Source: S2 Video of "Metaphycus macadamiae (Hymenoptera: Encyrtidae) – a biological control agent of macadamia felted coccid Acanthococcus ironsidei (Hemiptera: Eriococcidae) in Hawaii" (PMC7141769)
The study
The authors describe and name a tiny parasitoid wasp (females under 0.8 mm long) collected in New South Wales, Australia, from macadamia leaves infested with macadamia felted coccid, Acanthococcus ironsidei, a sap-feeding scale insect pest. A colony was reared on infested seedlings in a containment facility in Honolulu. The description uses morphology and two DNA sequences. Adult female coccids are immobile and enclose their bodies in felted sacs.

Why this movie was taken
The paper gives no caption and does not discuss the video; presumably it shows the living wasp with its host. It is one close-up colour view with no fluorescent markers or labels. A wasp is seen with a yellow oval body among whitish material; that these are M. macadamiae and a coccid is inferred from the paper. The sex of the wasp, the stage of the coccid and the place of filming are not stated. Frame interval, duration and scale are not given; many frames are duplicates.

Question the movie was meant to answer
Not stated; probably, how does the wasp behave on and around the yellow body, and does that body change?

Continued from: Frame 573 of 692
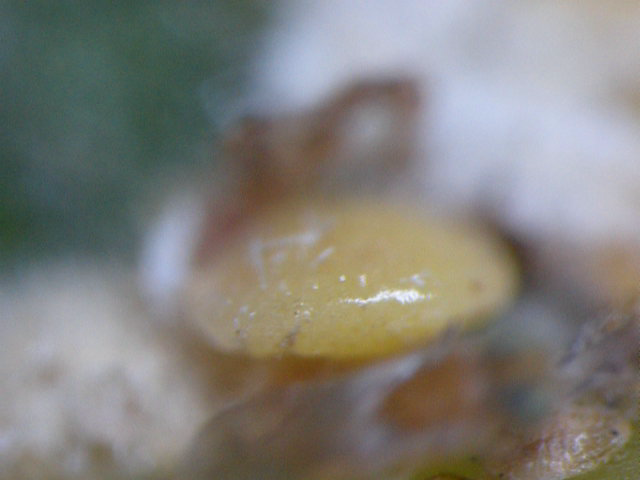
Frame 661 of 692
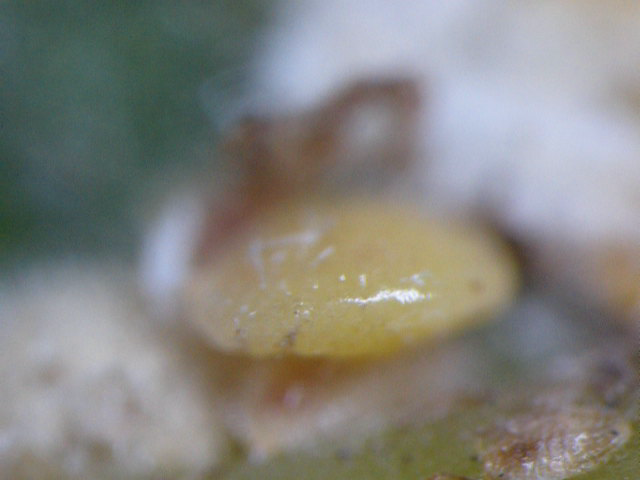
The wasp completes its bypass, walking past the coccid's far end and out of view without climbing on or probing. Early in the interval its head and thorax pass between the coccid and the ribbed body, and its legs reach across the ribbed body as the trunk moves over part of it. The head leaves view first, then the thorax, and the folded wings last. This steady, leg-by-leg passage fits walking rather than a hop. The wasp does not stop at the ribbed body, which seems to serve as footing rather than as a goal.

For the rest of the interval no wasp returns, so searching at this coccid has stopped, at least for now. Rejection, recognition of an already examined host and simple wandering all remain possible.

The coccid stays plump and still, its brown spot and flank mark unchanged, with no visible leak. That argues against obvious injury, but not against parasitism: in this species adult wasps emerge 12-21 days after hosts are exposed (PMC10607058), so a hidden egg would not show yet. Stillness is also normal for a settled scale, and does not by itself show its condition.

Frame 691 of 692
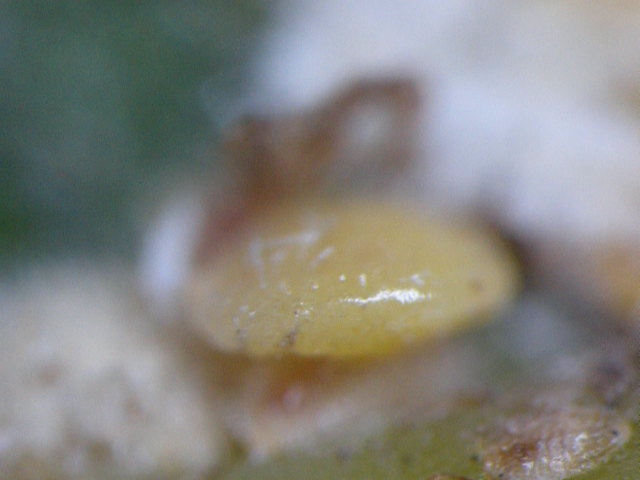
The coccid sits undisturbed and no wasp returns before the movie ends, so the search at this host stays broken off for as long as we can see. The coccid's outline, wax flecks, brown spot and flank mark hold steady, with no leak or loss of volume. That fits a settled insect left intact, although a hidden egg would not show on this timescale.

The angular brown structure behind the coccid also keeps its shape and place with no wasp nearby, further favouring debris or a torn sac over a second insect.

Taken together, the movie shows the wasp walking over the host, probably examining it with its antennae, leaving, and later a wasp bypassing it. It does not show drilling, egg laying or host feeding, and it cannot tell rejection from recognition of an already examined host or from simple wandering.

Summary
A parasitoid wasp must judge a host before committing an egg. Its antennal clubs carry touch and chemical receptors, while the settled coccid cannot walk away. The frame interval is unknown, so times are frame numbers.

The wasp, presumably *Metaphycus macadamiae*, stood over the coccid (1), then backed along it with lowered antennae (23–57), ending with a fast, drumming-like stroke. It moved forward and paused with both antennae bent over the host and its abdomen straight and clear of it (about 80–163), then resumed searching (165–183). It reached the near end, backed away and returned repeatedly (193–263), usually reaching ahead with its antennae before advancing. It left on foot across the whitish material (271–309).

Its wings then swung round out of view (315–321), and a wasp's head, probably the same one's, faced the coccid again by 333. It reached toward the coccid's margin (about 469–513), walked along its flank and was gone by 593. The coccid stayed plump and still throughout, with no visible leak. Drilling, egg laying and host feeding were never seen.

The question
The movie answers the probable question partly. It clearly shows a wasp walking back and forth over the yellow body with active antennae (23–263), leaving it (271–309), and a wasp, probably the same, later bypassing it (485–591). Examination is the best reading, but focus and depth leave antennal contact uncertain. The drilling posture known from another encyrtid, thorax raised and abdomen bent beneath it (PMC12376389), was not seen.

The yellow body does not visibly change: its shape, brown spot and flank mark match between frames 309 and 691. This argues against obvious injury, not against parasitism, because a hidden egg would not show so soon. The movie cannot tell rejection from recognition of an examined host or wandering, nor confirm either species. The pale orange body fits a female, since males of this species are dark (PMC10607058), but sex is not proven. Host stage matters too: females lay in young adult coccids and feed on immature ones (PMC10607058).

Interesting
1. The wasp repeatedly returned to one end of the host (193–263). It may be measuring the host or reading edge cues; hesitation about leaving is also possible. Confidence is low to moderate. Track wasps on hosts of different sizes, and on washed hosts or extract-coated beads.

2. The wasp that came back bypassed the coccid (485–591). It may have recognised chemical traces of an earlier visit. The quick turn (315–333) makes it probably the same individual, but confidence in recognition is low: this is one case. Offer marked females fresh hosts, hosts they have walked on, and hosts visited by others, then compare remounting.

3. A brown spot lies at the coccid's far end, clear from about 185. It could be an old puncture or a natural mark. Early blur, and a foot resting beside it, hide when it first appeared. It is probably not a wound made in this movie: puncture wounds in fly larvae take hours to darken (PMC479041), though coccids may differ. Confidence is low. Compare unexposed coccids, and dissect spotted ones for eggs; this species has stalked eggs (PMC10607058), and in another encyrtid the stalk stays visible at the puncture (PMC12376389).

